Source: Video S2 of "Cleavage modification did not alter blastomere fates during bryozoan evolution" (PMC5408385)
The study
The authors film living embryos of the marine bryozoan Membranipora membranacea with 4D microscopy, trace cells by hand to build a lineage, map MAPK activity and developmental gene expression, and compare the development with that of spiral-cleaving animals.

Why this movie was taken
The embryos are opaque, so the two poles were traced in different individuals. These two untreated wild-type embryos, wt3 (left) and wt4 (right), are additional recordings, both viewed from the animal pole. No stain or fluorescent marker is used; contrast is differential interference contrast. Embryos were mounted at the 2-cell stage on poly-L-lysine-coated slides at 15 °C. A stack of 40–60 optical slices was taken every 40 s, and each time point was merged into one in-focus image. Playback is 25 frames per second (1000×), with wt3 sped up by 5% to match wt4 in stage. It covers about 3 to 25 hours post activation of the egg. No clock or scale bar is stated.

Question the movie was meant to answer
How do cell divisions and overall embryo shape proceed over this period, and how similar or different are two individuals?

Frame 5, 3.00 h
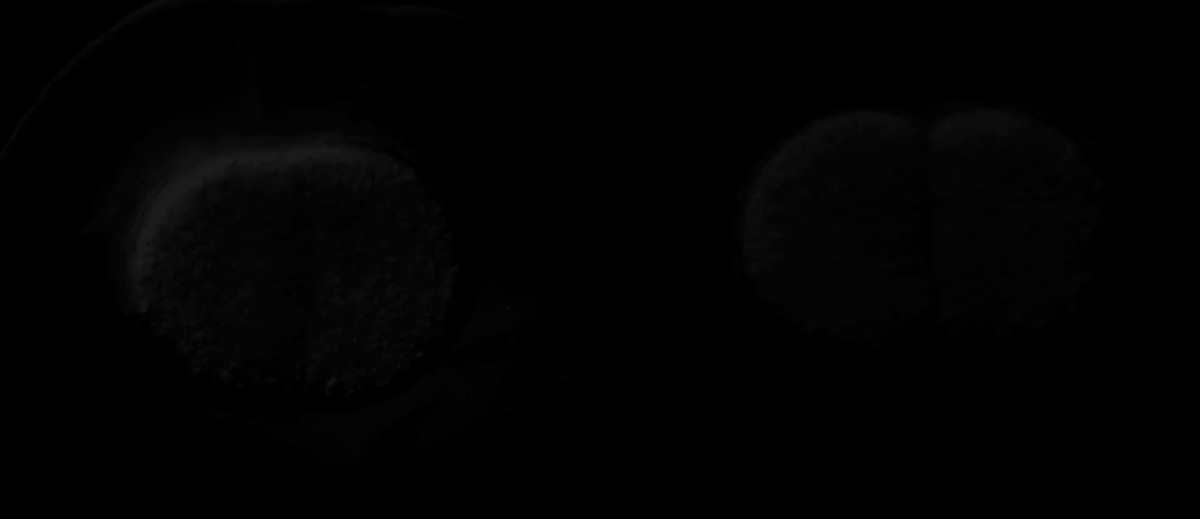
Each embryo here is a single fertilised egg partitioning its own yolk-rich cytoplasm. Early cleavage makes smaller cells, with spindles and actomyosin rings setting where each furrow falls, while maternal stores supply the yolk and probably most of the regulatory products at first. In *Membranipora*, eggs are shed into the sea and develop into a feeding cyphonautes larva. Bryozoan cleavage is known from other work to be biradial, with cells stacked in mirror-symmetric tiers rather than twisted as in spiral cleavers. The recording tests how reproducibly division order, spindle direction and embryo shape unfold in two unperturbed individuals. Looking down on the animal pole, it should follow the animal cells best, because the opaque yolk hides the vegetal side.

Both embryos are now at the two-cell stage: a single boundary splits each into blastomeres of roughly equal size, so the first division has been about equal. In wt4 the boundary ends in a clear notch where the two cells round away from each other. The wt3 cells share a flatter contact inside a smoother oval outline, perhaps because they press together more closely or sit at a different point in the cell cycle. Their coarse granularity probably reflects yolk. The frame is too dim to judge nuclei or spindles.

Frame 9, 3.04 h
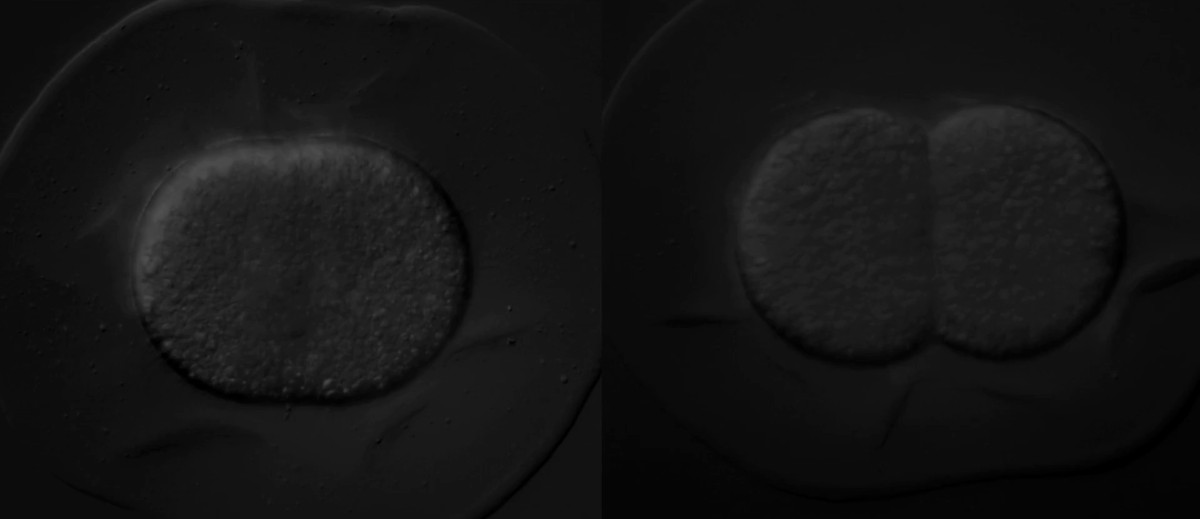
Neither embryo visibly divided in these two or so minutes, which is expected when cleavage cycles at 15 °C probably take most of an hour. The overall brightening is the movie fading in, not a change in the cells.

The clearer view shows two adhesion states. In wt4 the blastomeres meet at a straight interface with a cleft at each end, so cortical tension still rounds each cell against its neighbour. In wt3 the outline is continuous and the boundary barely traceable, so my earlier description of its flat contact was too confident. Its cells may be compacted, as blastomeres in many embryos flatten together between divisions, though tilt or the focus merge could also hide the cleft.

Each embryo sits in a wide, wrinkled envelope, probably the fertilisation envelope raised at egg activation. The fluid space beneath it leaves the blastomeres room to change shape while enclosing them.

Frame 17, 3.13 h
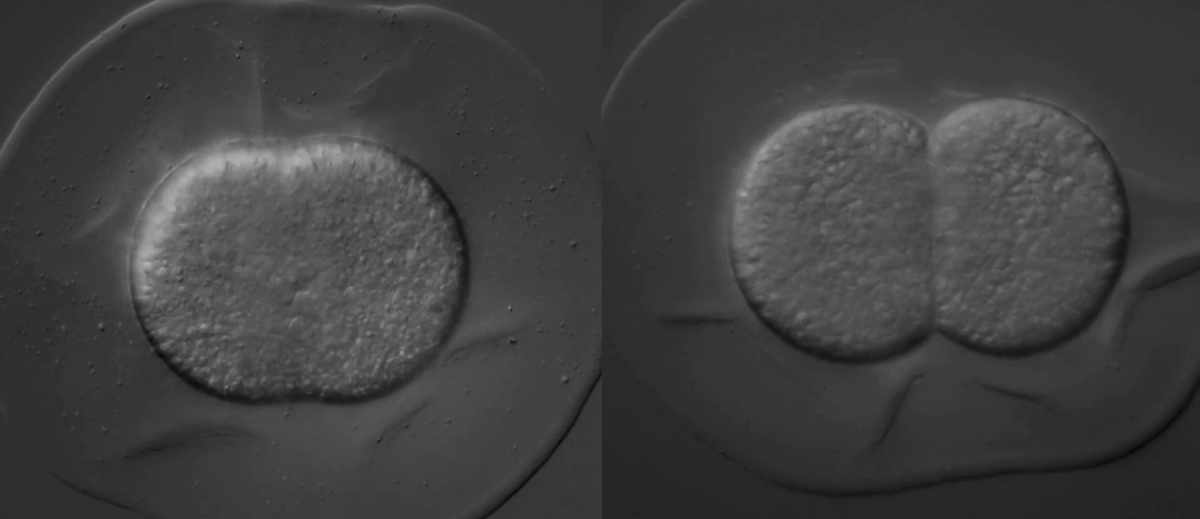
The cortex of wt3 is now drawing inward at the middle of the embryo's long axis. Its two flat flanks have become shallow opposing notches within about five minutes, one slightly ahead of the other, while both ends stay broadly rounded. The likeliest cause is that two flattened blastomeres are regaining cortical tension and rounding up along a boundary they already have, as many embryonic cells do on entering mitosis. The embryo was mounted at the two-cell stage, and a faint shade across its middle at 3.00–3.04 h lies on this same plane. An actomyosin ring starting the first cleavage would also indent both flanks but fits these points less well, although no membrane clearly crosses the granular interior in this frame.

In wt4 the two equal cells keep their straight contact and look at most slightly rounder, with no new furrow. The two embryos therefore differ mainly in how far their cells have rounded apart, possibly just a small offset in timing.

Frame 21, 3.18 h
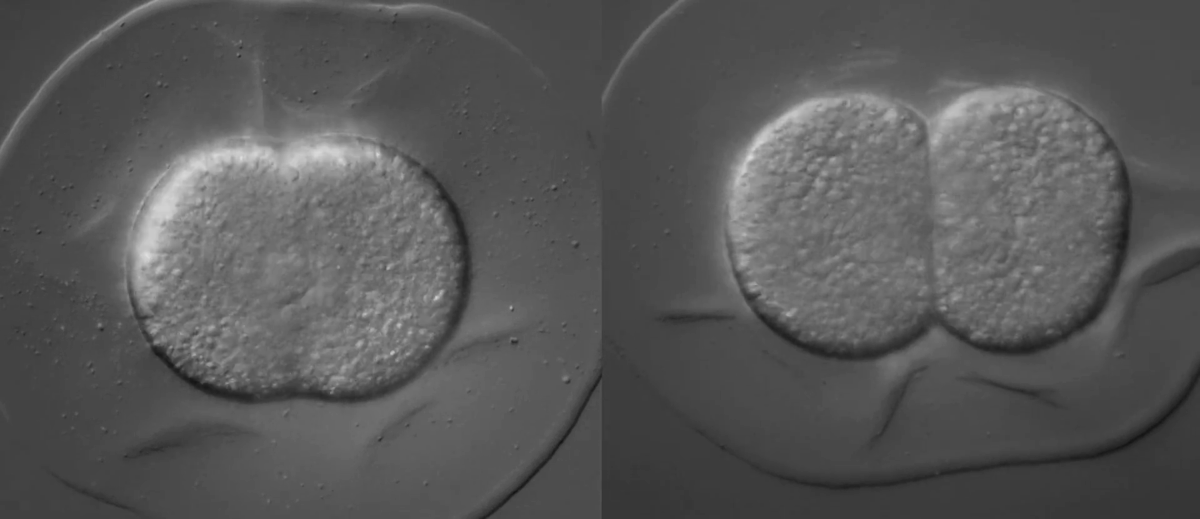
The cortex of wt3 keeps tightening along the same plane. Over about three minutes both opposing notches have become sharper and deeper, and one, a faint dip before, is now a distinct cleft. Progress this steady from both flanks makes a passing wrinkle unlikely. It fits two blastomeres rounding up and deepening the clefts at the ends of their shared boundary, probably as they approach mitosis. A first-cleavage ring would look similar from outside but is less likely in an embryo mounted with two cells. The cytoplasm between the notches looks somewhat smoother than the granular periphery, perhaps because yolk is excluded from it, but I still cannot trace a membrane across it.

In wt4 the two equal blastomeres keep a complete, nearly straight contact with clefts at both ends. They shift and tilt slightly together, with no new furrow, so their second division has not visibly begun. wt3 is moving toward the shape wt4 already has, so the earlier difference may be a small lag or just a difference in how tightly the two cells press together.

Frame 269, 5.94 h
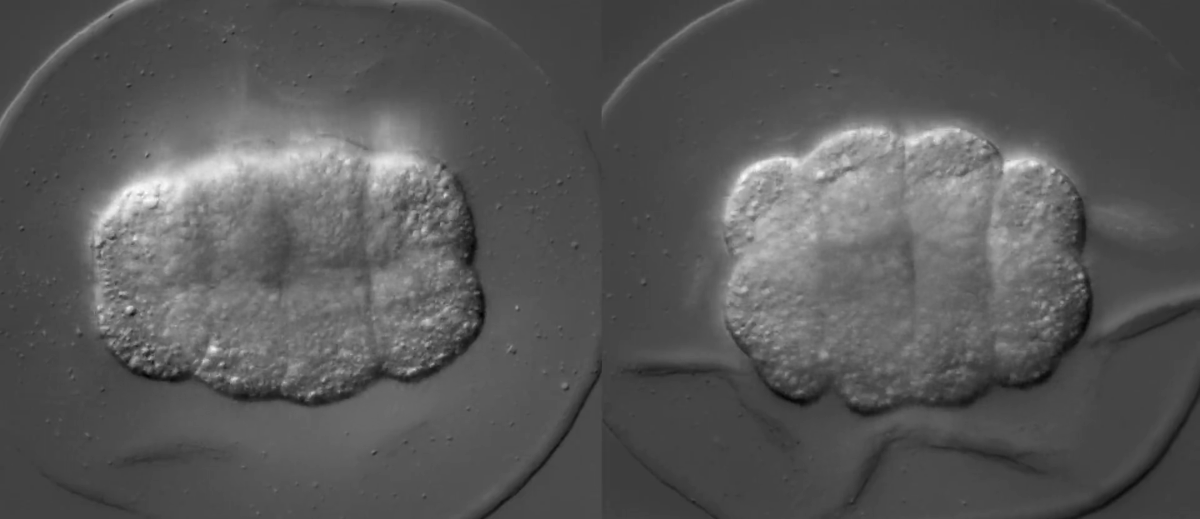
Both embryos have gone through three more near-synchronous cleavages with the same spindle geometry. At 3.22 h furrows cut at right angles to the first plane, in both wt3 cells but only one of wt4's, and by 3.27 h each embryo has four quadrants. wt3 was therefore already two-celled, its notches coming from cells rounding before mitosis, and it was not lagging.

The quadrants flatten together, then round up and divide again at about 4.25 h. wt3's tilt exposes a second tier of cells beneath the animal one, as expected of the equatorial third division known in *Membranipora* (PMC5104510). Both embryos then stretch before any new furrow shows: wt3's length-to-width ratio rises from 1.0 at 4.91 h to 1.4 at 5.27 h, probably as parallel spindles lengthen. The animal quadrants split side by side by 5.32 h in wt3 and at 5.36–5.45 h in wt4, where one half divides a few minutes ahead. This leaves two mirror-aligned rows of four without a spiral twist, probably the 16-cell stage seen from above, with cleavages roughly 65 minutes apart.

By 5.94 h the cells press together again, more tightly in wt3, probably as cortical tension falls and adhesion spreads contacts between divisions. The shared pattern suggests tightly controlled spindle orientation.

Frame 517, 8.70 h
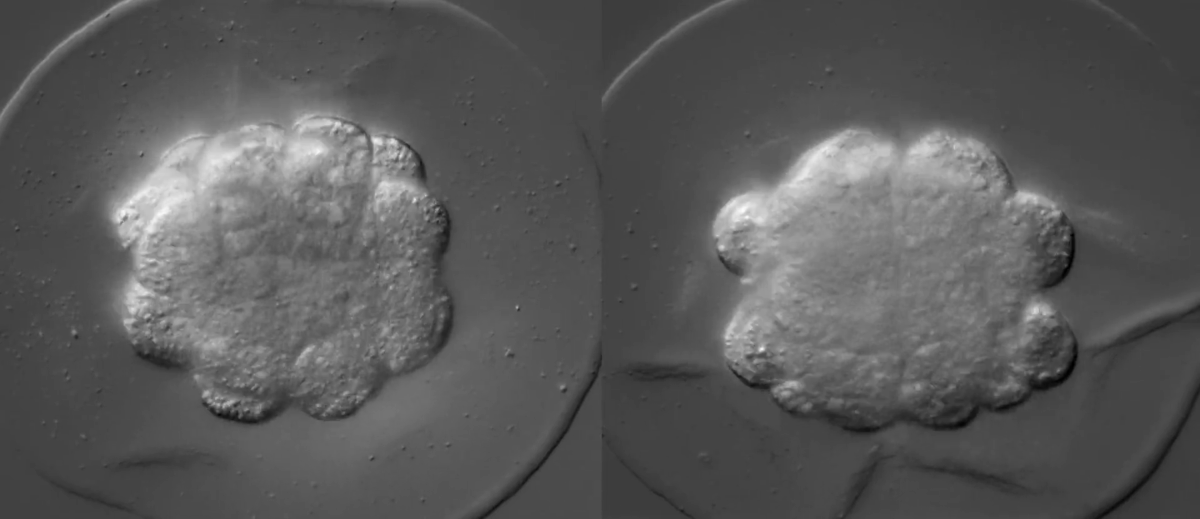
Both embryos are replacing the elongated two-by-four array with a rounder, many-celled disc, as further divisions add smaller cells around the margin. In wt3, cells bulge out at one flank by 6.86 h and lobes ring most of the embryo by 7.78 h, shortening its long axis and widening the short one. wt4 rounds less; paired cells bulge beside its midline at 7.32 h, and by 8.70 h rounded cells project at both ends in near mirror image. New spindles lying across the earlier direction would explain this, probably through the fifth and sixth cleavages, though hidden cells prevent a count.

Rounding and flattening now visit different groups at different times, so the near-synchrony of earlier cycles is loosening. wt3 rounds up strongly by 8.24 h and is flattening again at 8.70 h while wt4 still bulges, so it no longer looks delayed. The coarse granules stay most obvious in marginal cells, perhaps reflecting uneven yolk sharing. wt3's lopsided rim is probably partly tilt, exposing lower tiers.

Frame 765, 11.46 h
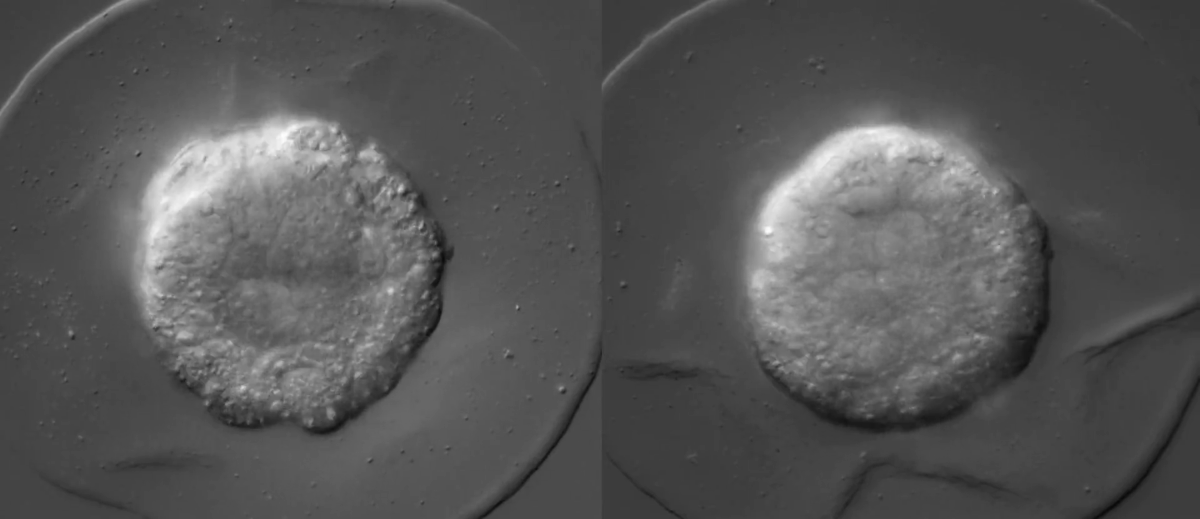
Both embryos are consolidating into compact, nearly circular balls of smaller cells, probably as continued division and spreading cell contacts erase the large lobes. wt4's outline smooths by 10.08 h, then cells bulge locally at one flank (10.54 h) and at the opposite side (11.01 h) before flattening. wt3 stays lobed, with two prominent cells at one end at 10.08 h, and is smooth by 10.54 h. Such local bulges are probably mitotic rounding, now out of step between regions. The embryos also swap order, so flattening earlier is a poor guide to which is ahead, contrary to my last note.

wt4 loses its long axis without gaining width across it. At roughly constant volume, it has probably thickened along the animal–vegetal axis, though tilt could contribute.

Smoother animal cells now sit inside a granular rim, clearest in wt3 from 10.54 h, supporting uneven yolk sharing. In *Membranipora*, equatorial cells form the larval ciliated band, so this rim may include its precursors. Any vegetal cell internalisation would be hidden here.

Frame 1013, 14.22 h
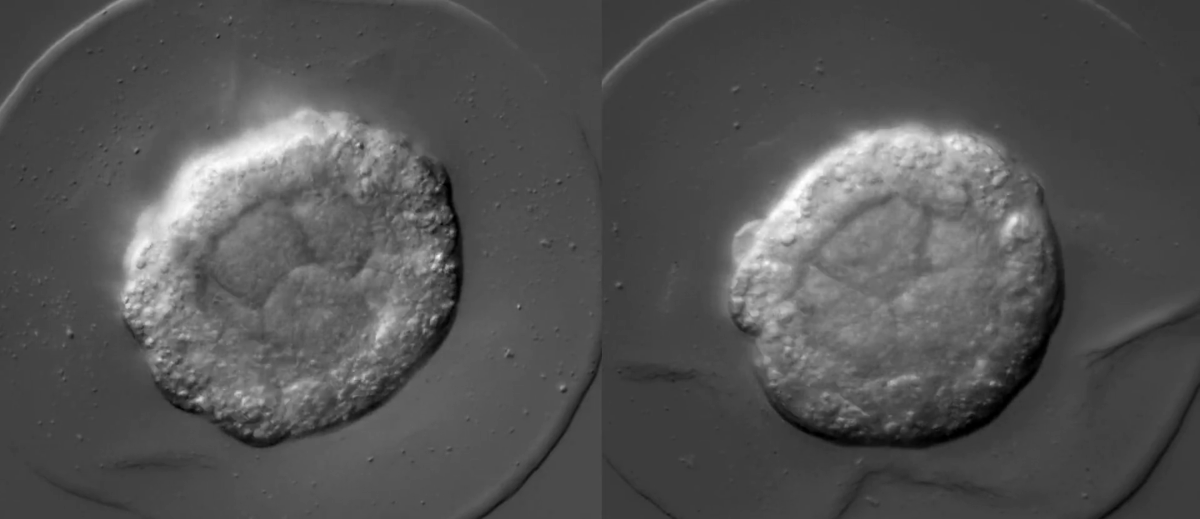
Both embryos are sorting their animal side into a central field of a few large, smooth cells within a collar of smaller, yolk-granular ones. In each, about four broad cells meet near the animal pole by 12.84 h, and at 14.22 h one on the same side is sharply outlined. Their membranes sharpen and blur at different times, probably as cells round and flatten asynchronously. They probably help form the larval apical disc.

Before this, one flank of wt3 swells into a blunt corner at 11.6–11.8 h and flattens again by about 12 h. The study's lineage tracing of this same embryo places a late division of a D-quadrant animal cell in this quadrant at this time, about an hour and a half after its three counterparts. The bulge may belong to this local, lopsided round of mitosis, which breaks the biradial symmetry. wt4 shows only small knobs on opposite flanks at 12.39 h.

By 14.22 h the collar borders the field more steeply, suggesting that central cells are settling inward or marginal cells rising around them; DIC shading cannot prove a depression. Both embryos also widen by about 6% from their most compact state near 11.4 h, so the animal–vegetal thickening I inferred for wt4 may have been temporary.

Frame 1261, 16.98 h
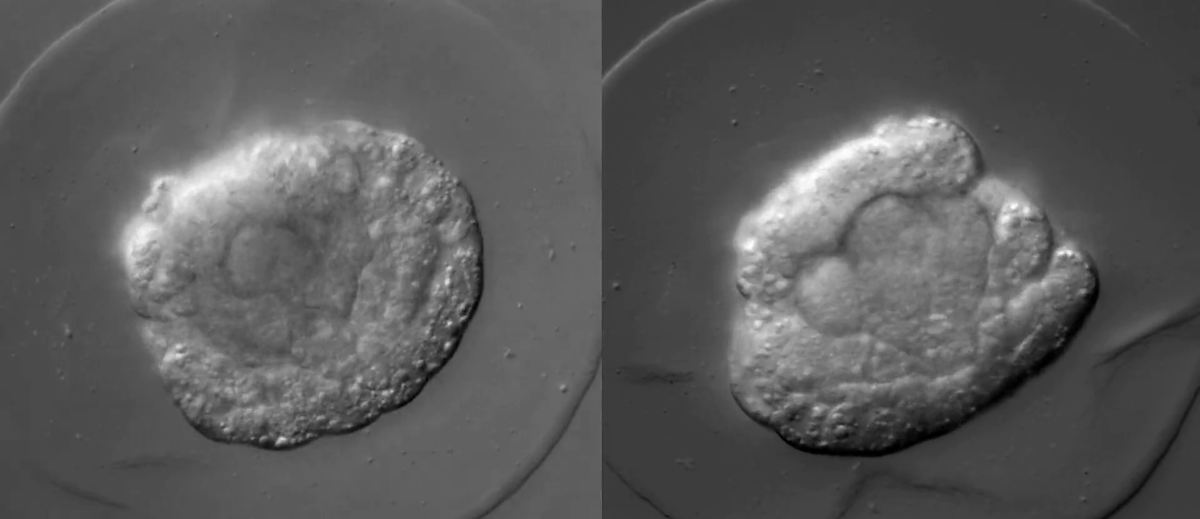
Both embryos are now remodelling their collar while dividing the central animal field more finely. wt4's broad cells, still clear at 14.68 h, give way to smaller outlines from about 15.0 h, and wt3's field also becomes more finely divided. One rounded cell stands out in each field at 16.98 h, probably entering mitosis.

The collar of wt4 changes most. A bulge that appears at 14.68 h persists and gains a notch by 16.06 h. Between 16.53 and 16.98 h it sharpens into a smooth, elongated ridge with a rounded free end, while other lobes separate along the opposite flank and one projects outward. Two hours is too long for one cell's mitotic rounding, so groups of collar cells are probably contracting and moving together, perhaps as ciliated-band precursors. The ridge's steep inner edge strengthens the case that the centre is becoming recessed.

wt3 stays more compact, with a lasting bulge on one flank from 15.60 h. The central subdivision is thus shared, but the deep lobing is not; a timing offset, tilt or abnormal loosening of wt4 could explain that.

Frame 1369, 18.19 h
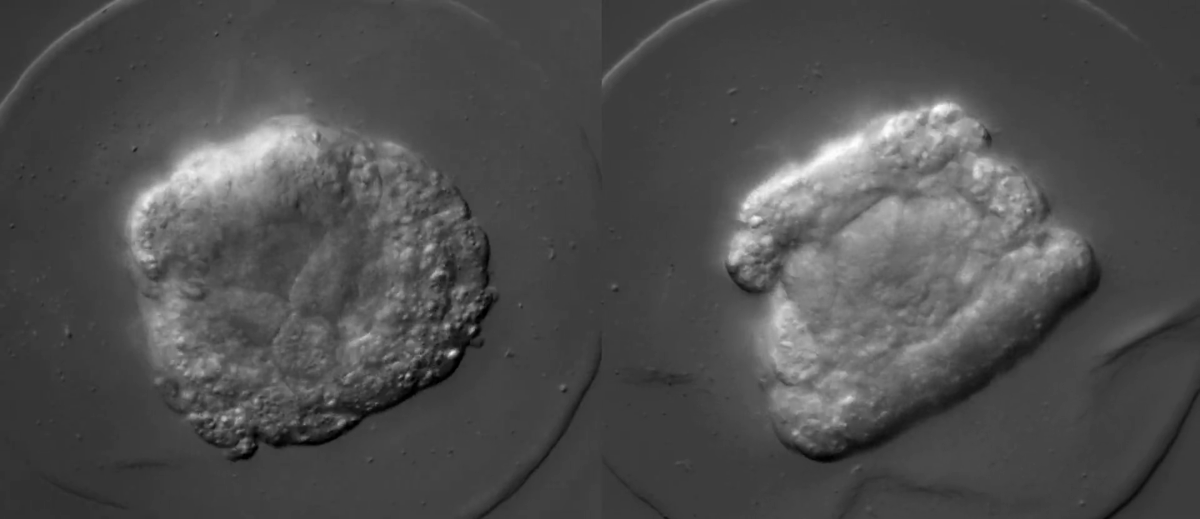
The collar of wt4 is reorganising into two long, nearly parallel ridges with the animal field between them. The opposite side of the collar straightens into a second smooth bar, mainly after 17.59 h. The first ridge separates at its other end too, where a cleft opens by 17.38 h and leaves a projecting lobe by 18.19 h. The small lobes between the ridge ends draw closer together. This ordered pairing makes simple loosening less likely, and coordinated contraction and rearrangement of collar cells more so, although no cilia are visible to confirm ciliated-band identity.

wt4's prominent central cell stays rounded until at least 17.59 h, weakening my suggestion that it was entering mitosis. wt3's had lost its outline by 17.18 h, which fits division or flattening. Wedge-like cells then outline a darker centre in wt3, possibly narrowing apically as the field recesses. Its rim sprouts small knobs after 17.79 h, which could be rounded cells or blebs, but no comparable ridges.

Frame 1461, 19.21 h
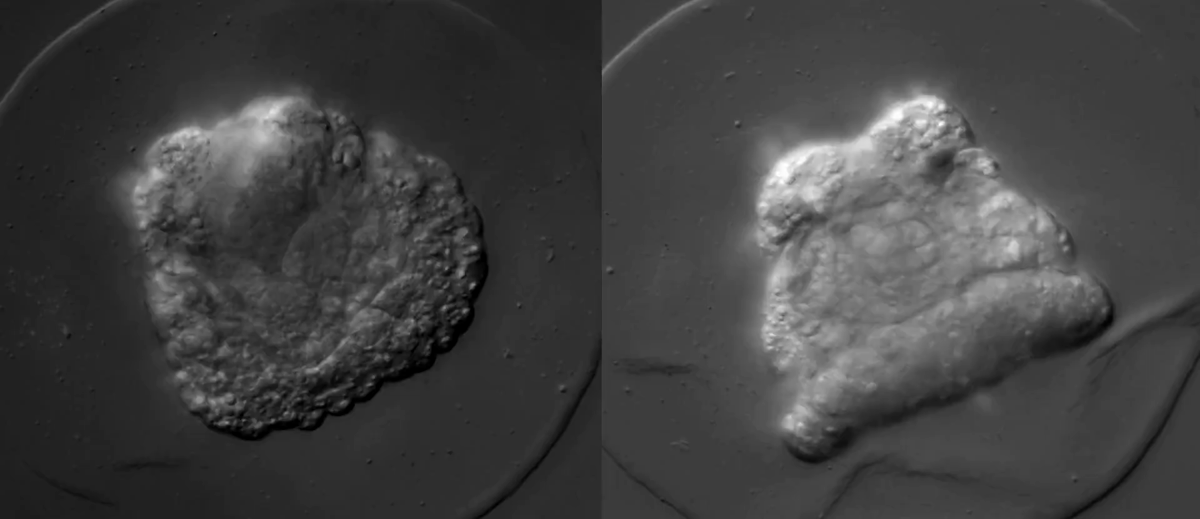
Wt3 is now folding its collar too: a smooth, broad dome rises from one flank, and from about 18.70 h notches deepen on either side until it stands between two granular lobes at 19.21 h. A dome this wide probably reflects many cells bending or moving together, though tilt could exaggerate it. This weakens my claim that deep lobing is peculiar to wt4 and favours a timing offset, although the folds differ in form. wt3's outer knobs retract by about 18.5 h, consistent with transient blebs or rounded cells, leaving a finely scalloped rim of small cells.

wt4 loses its neat parallel pairing. One ridge shortens and separates into two end lobes with an indentation between them, while the other stays continuous and pinches off a terminal knob after 18.87 h. This uneven remodelling suggests that contractile forces differ along the collar. Nested, curved outlines also appear in wt4's animal field, perhaps apical-disc cells arranging around a centre.

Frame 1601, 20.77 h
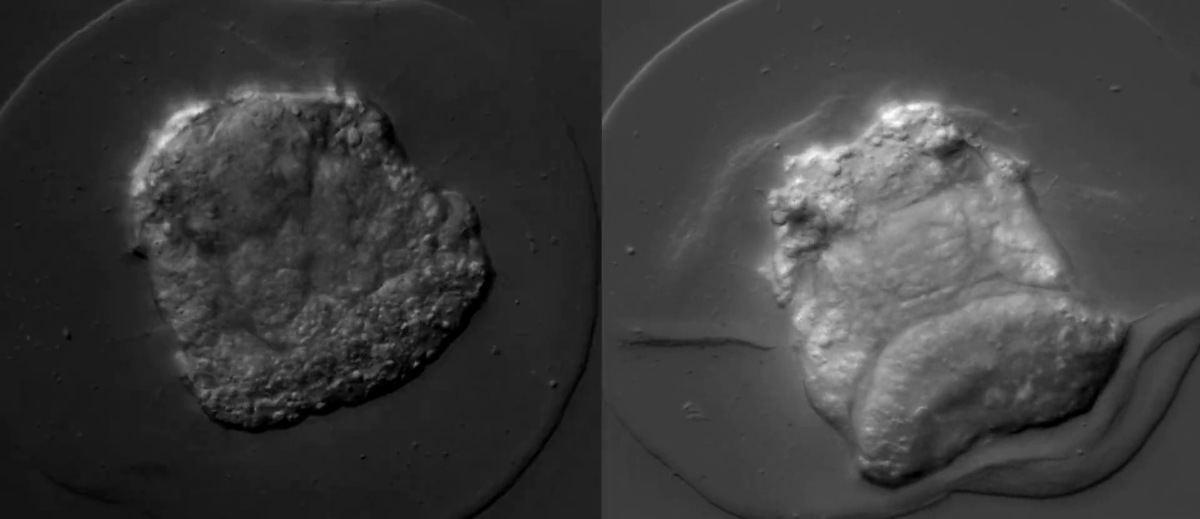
Both embryos may now be growing their first motile cilia. From about 20.0–20.2 h fine hair-like projections fringe wt3's edge beside the former dome, and similar ones appear on wt4's flanks from about 20.1 h. Beating cannot be resolved from merged stacks taken every 40 s. A faint streaked arc spreads through the fluid beside wt4 from about 20.3 h, but other streaks there were present hours earlier, so envelope folds are a likelier source than ciliary currents.

wt4's surviving ridge swells inward into a broad, arched cushion, mainly after 19.99 h. Its terminal knob is reabsorbed by about 20.25 h, so "pinches off" was wrong. Continuing tissue bending or internal pressure could drive this swelling. The nested outlines sharpen into an oval by 19.47–20.25 h, as expected if apical-disc cells are organising around a centre, then grow fainter as the field tilts or flattens.

wt3's dome sinks into the surface by 19.99 h and its scalloped rim smooths, so that fold was transient. The two embryos still differ strongly in shape.

